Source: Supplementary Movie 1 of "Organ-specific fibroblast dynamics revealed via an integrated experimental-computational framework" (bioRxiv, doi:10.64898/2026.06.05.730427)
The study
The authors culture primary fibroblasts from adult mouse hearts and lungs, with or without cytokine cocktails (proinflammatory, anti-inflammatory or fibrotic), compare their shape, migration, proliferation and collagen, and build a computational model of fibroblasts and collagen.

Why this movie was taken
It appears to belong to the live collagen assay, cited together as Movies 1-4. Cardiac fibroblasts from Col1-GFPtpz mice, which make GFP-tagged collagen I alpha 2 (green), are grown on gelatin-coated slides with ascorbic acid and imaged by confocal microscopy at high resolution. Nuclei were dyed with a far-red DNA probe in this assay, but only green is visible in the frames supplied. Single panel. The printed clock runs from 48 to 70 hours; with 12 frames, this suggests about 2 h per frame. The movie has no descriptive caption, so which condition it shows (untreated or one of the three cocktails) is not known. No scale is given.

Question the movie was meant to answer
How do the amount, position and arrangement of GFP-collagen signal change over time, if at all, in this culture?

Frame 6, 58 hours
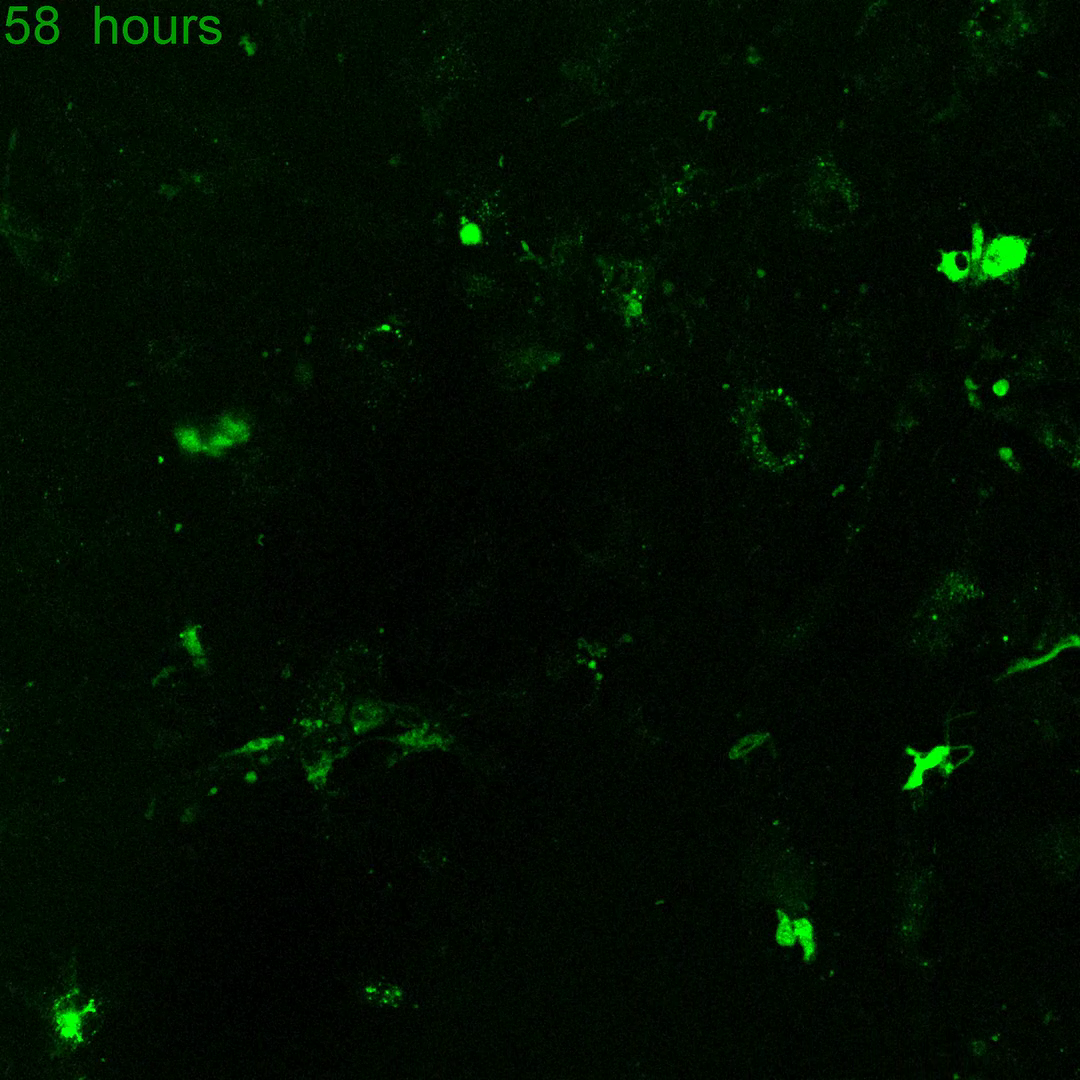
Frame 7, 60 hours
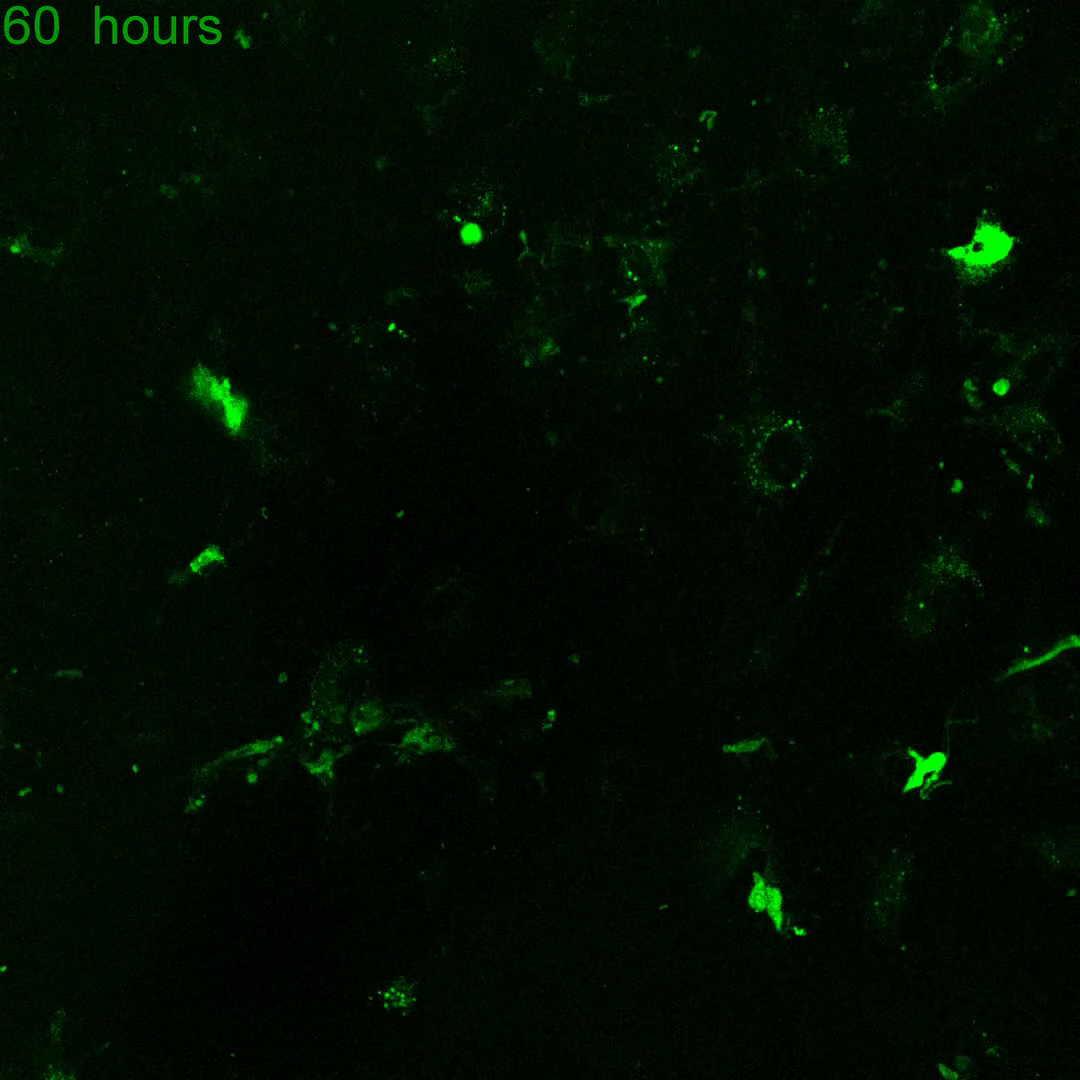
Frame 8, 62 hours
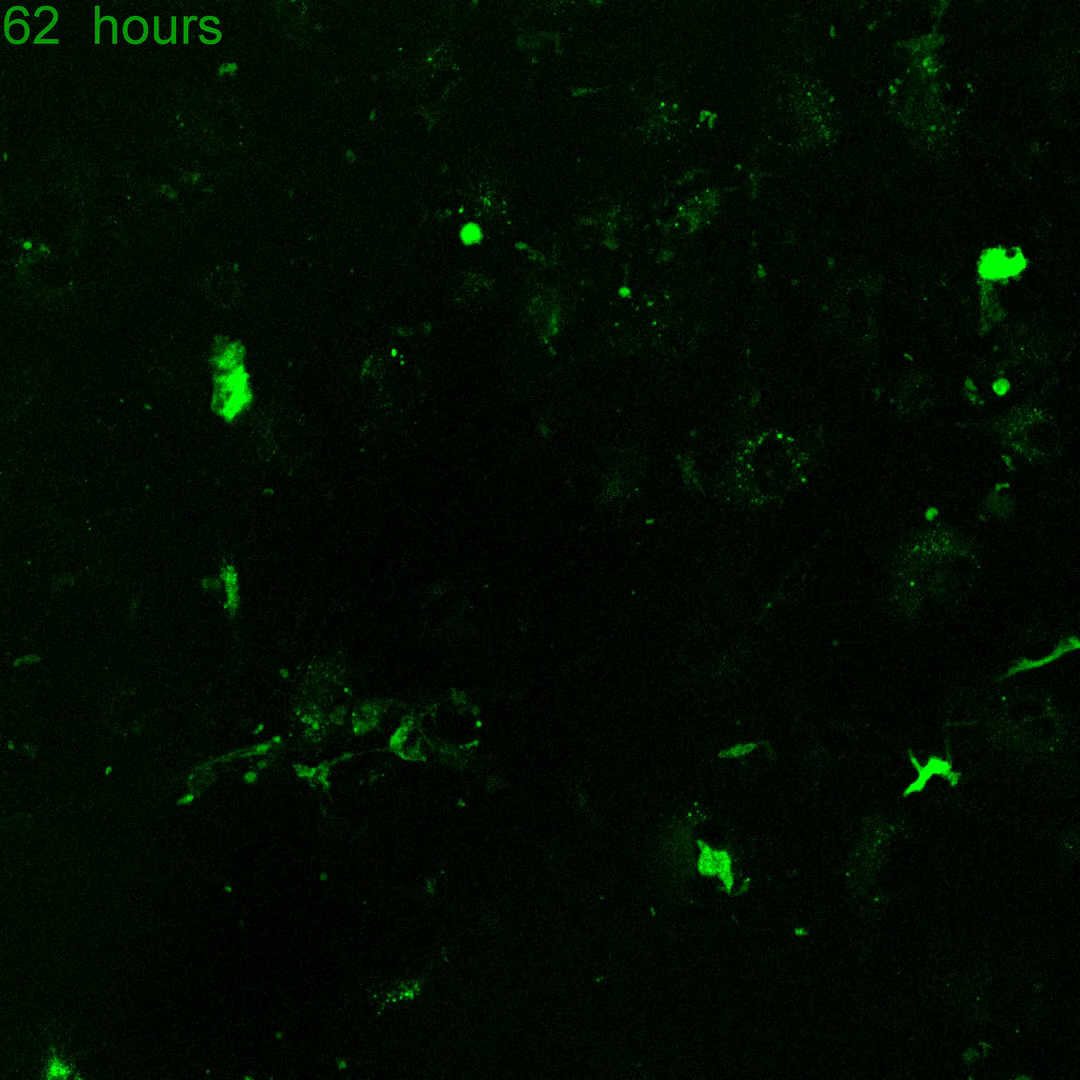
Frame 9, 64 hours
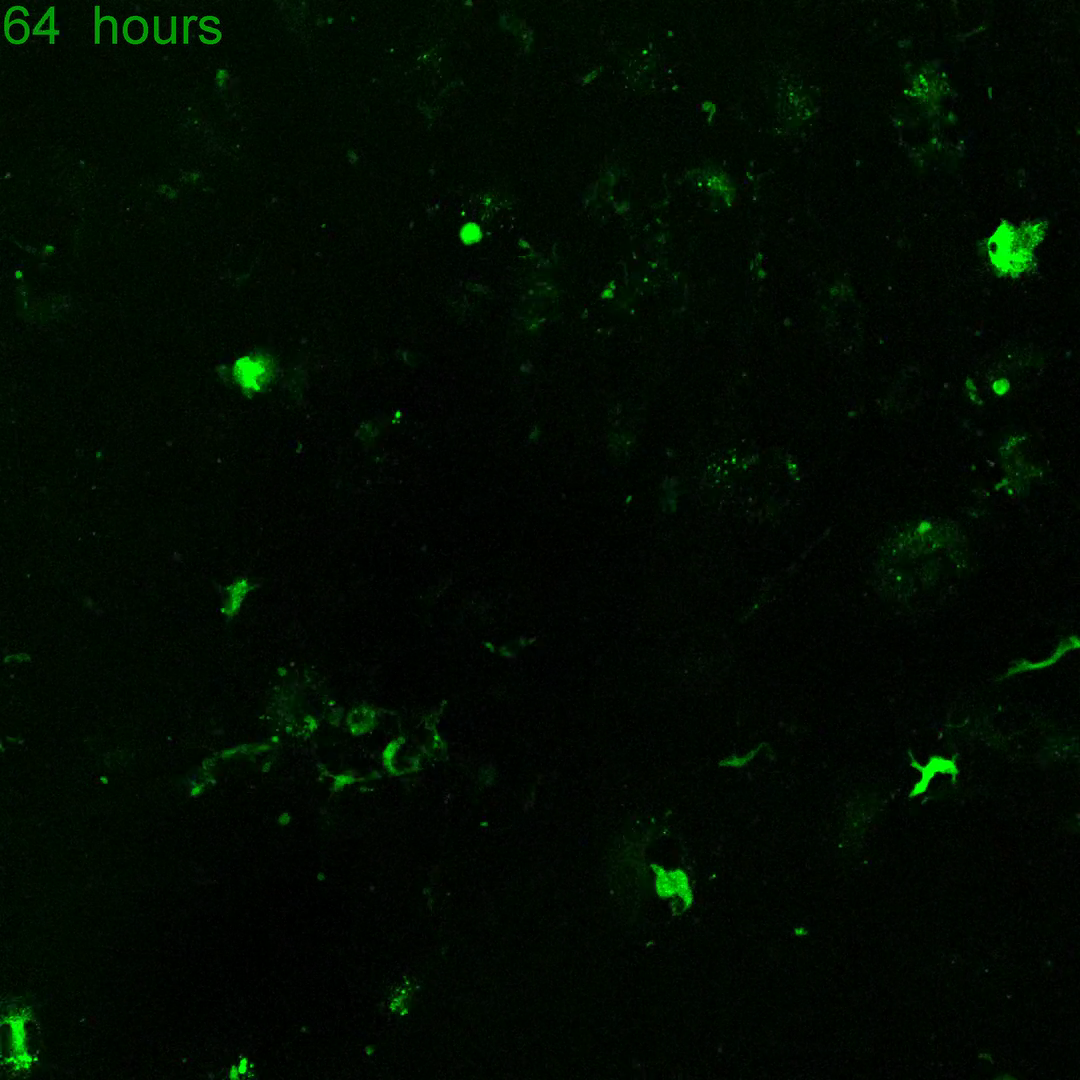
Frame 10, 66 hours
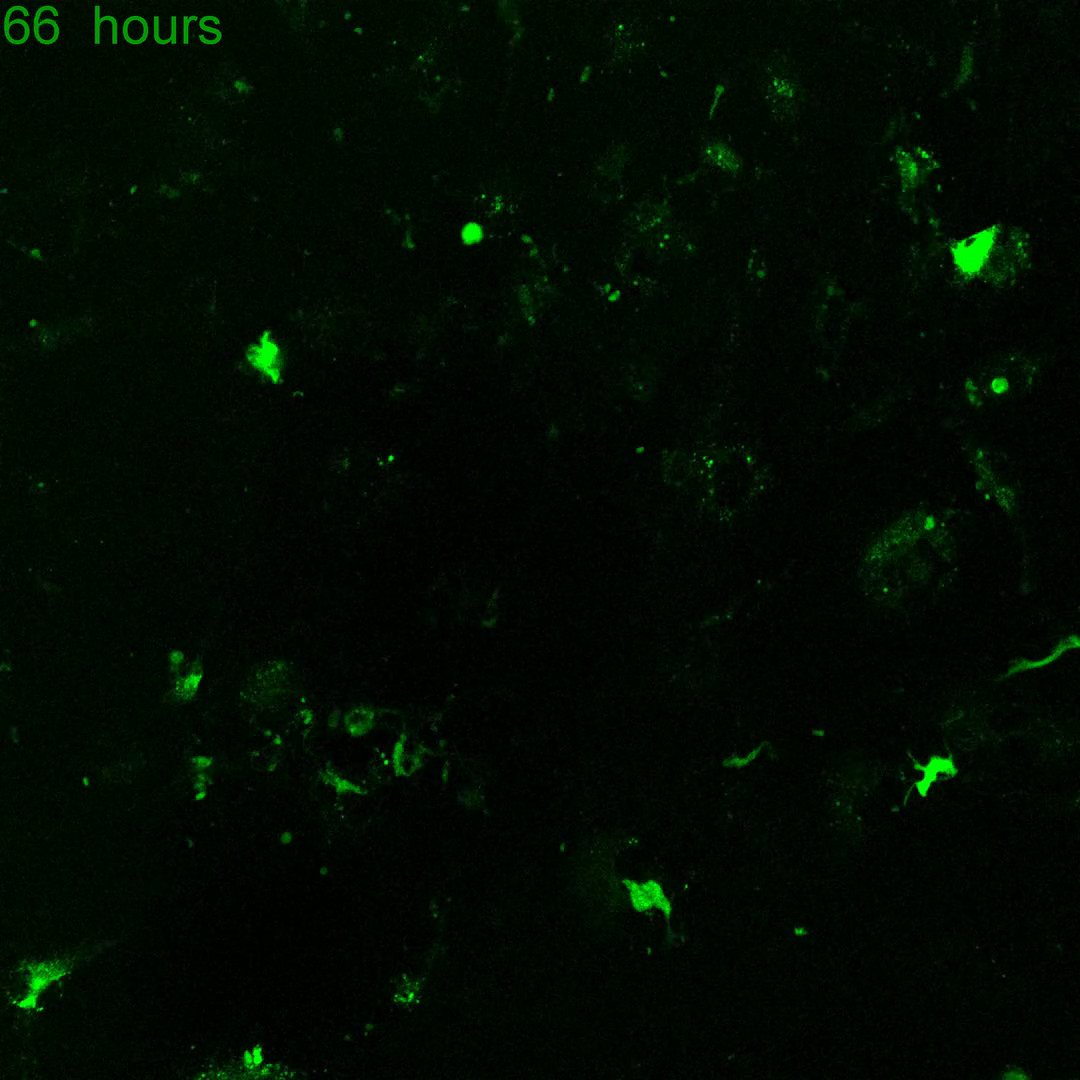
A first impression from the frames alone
One punctate cell's transit coincides with break-up of the long collagen strand, and its puncta look clearer afterwards. Seen: a faint cell with puncta around a dark oval moves steadily leftward along the top of the deposits from about 58 h to 70 h. The long strand on the left is continuous at 58-64 h and reduced to separate clumps from 66 h, when the cell comes alongside it. The cell's puncta are barely visible at 58 h and clearer from 62 h. Inference: the cell may snap, sever or take up the matrix it crawls over, becoming labelled by scavenging rather than by synthesis. The notes record the strand loss and the cell but do not link the two. Timing alone does not prove cause, and focus could affect both thin strands and puncta.

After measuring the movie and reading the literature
Passing cell and collagen strand: probably coincidence
A speckled cell does glide past a glowing collagen strand around the time it falls apart, but the strand was only hours old, strands in this movie fall apart about one time in three between frames, and the cell seems to have been speckled before it arrived, so the movie gives no good evidence that the cell broke or ate it.

What would decide this (nuclear channel, membrane dye, z-stacks, minutes-scale frames, uptake or protease block) is not in the files, so cause is untested. There is one cell, one strand and one coincidence.

Seen: a cell marked by GFP-collagen puncta round a dark, nucleus-like oval travels left above the ragged deposits from 58 to 70 h, and a nearby bright strand loses continuity between 64 and 66 h. Drift is too small to explain either, and a static bead keeps its edge sharpness across the break. The first reader's sighting is largely right. The history around it changes its meaning.

First, the strand is not an established fibre. At 56 h its place holds separate clumps; it is full length only from 60 to 64 h. It appears in the same step in which a hazy GFP body just above disappears. I infer that the body moved and was stretched into the strand, which may be a cell process or cell-carried aggregate. The left end began to withdraw before the break and the material bunched up on the left, as in collapse under tension.

Second, break-up is common here. A detector that finds this break also flags 15 of 45 elongated piece-steps in this movie, and breaks in all three others. The same box lost continuity at 52-54 h with the cell well to the right, so the cell was alongside in 1 of 2 break-ups. Still, 64-66 h is a sizeable change, lower in overlap than 5 of 10 other steps.

Third, the geometry does not favour severing by this cell. Its puncta reach the right end at 64 h, but that end survives; the gap lies about 84 px from its centre. Unseen cytoplasm might reach that far, so a mechanical role is not excluded.

Fourth, the puncta probably predate contact. A ring is visible from 48 h, but its signal is only at the 91st-98th percentile of random dim positions until 56 h, so this is suggestive. A brightening from about 6.5 to 10.3 follows, starting before the break. Another punctate cell elsewhere is brighter and dims. Encoding also makes some later frames less noisy.

By eye, none of three other movies gives a clear joint event. The paper does not describe one, but Figure 5d shows such puncta as usual in untreated and proinflammatory cells. Cell-driven distortion of GFP-collagen (with snapping of fibronectin cited), collagen uptake into puncta and endogenous punctate pools are in print.

Verdict: a real coincidence in a restless deposit. Severing or scavenging by this cell is not supported.

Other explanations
1. The punctate cell mechanically pulls the strand apart (about 15%). For: contact at the right end at 64 h, loss by 66 h. Against: the end nearest the cell stays while the far part bunches away; an earlier break occurred without it. Edges invisible, 2 h sampling: not excluded.
2. The cell takes up strand material and so becomes labelled (about 6% as main source of the puncta). For: signal 6.5 to 10.3, early puncta only at the 91st-98th percentile of chance; uptake into puncta is established; strand box falls 61.9k (64 h) to 38.7k (68 h). Against: gain starts before the break; a punctate cell elsewhere is brighter and dims from 13.8 to 7.7, so levels vary without this strand; most signal is still present as clumps at 66 h (54.2k).
3. Focus, encoding or bleaching (about 4% as whole explanation; contributes to puncta clarity). For: uneven noise, falling background, no z-stack. Against: bead edge gradient steady (66.0, then 64.5); displaced clumps show material moved.
4. Proteolysis by any cell: cannot be told apart.

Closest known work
Nearest: PMC6759523 (opened, passages): same GFPtopaz collagen from the Dallas laboratory, in bone cultures; cells stretch, distort and push collagen fibrils; cites earlier live imaging of snapping and recoil of fibronectin fibrils by local cell forces. Same: motile cells reshape labelled matrix. Differs: cell type; the cited snapping is of fibronectin.
PMC12012225 (opened, passages): live mNG-Col1a2 fibrils pulled into loops 'potentially by flow or mechanical force from the cell above'; fibril shrinkage not observed; cites internalisation of fragmented fibrils by electron microscopy. Differs: fine fibrils, faster frames.
PMC11735028 (opened, passages): fibroblasts take labelled collagen-I into puncta and reuse it. Differs: supplied soluble collagen, not a strand crawled over.
PMC12595305 (opened, passages): tagged endogenous collagen in punctate compartments and a long-lived intracellular pool; the ordinary reading of the puncta.
PMC9033714 (uPARAP/Endo180 review): abstract only, a check.
Left as new: nothing established; only an untested n=1 coincidence in cardiac fibroblasts.

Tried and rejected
Spot counts as proof of gain: the empty control gave up to 14 spots in 48-58 h, so mean signal above a local floor was used. Random-position null for early puncta: only 91st-98th percentile for the mean and 88th-95th for the bright tail at 48-56 h, so my claim of pre-labelling was softened. Automatic centre-to-strand distance failed at 64 h (strand merged with cell, 16 px). Overlap: my first reading that the 64-66 h step was no more disruptive than most others was too strong; it is lower than 5 of 10. Overlap was uninformative for small moving controls (clump, thin fibre near zero); neighbours gave 0.49 and 0.81 against 0.38 for the strand box. Movie 2 visited and unvisited fibres both fluctuate; no conclusion. Cell-strand mass balance not trusted: cell signal goes 41.9k, 33.7k, 47.9k over 62-66 h. Drift rejected.

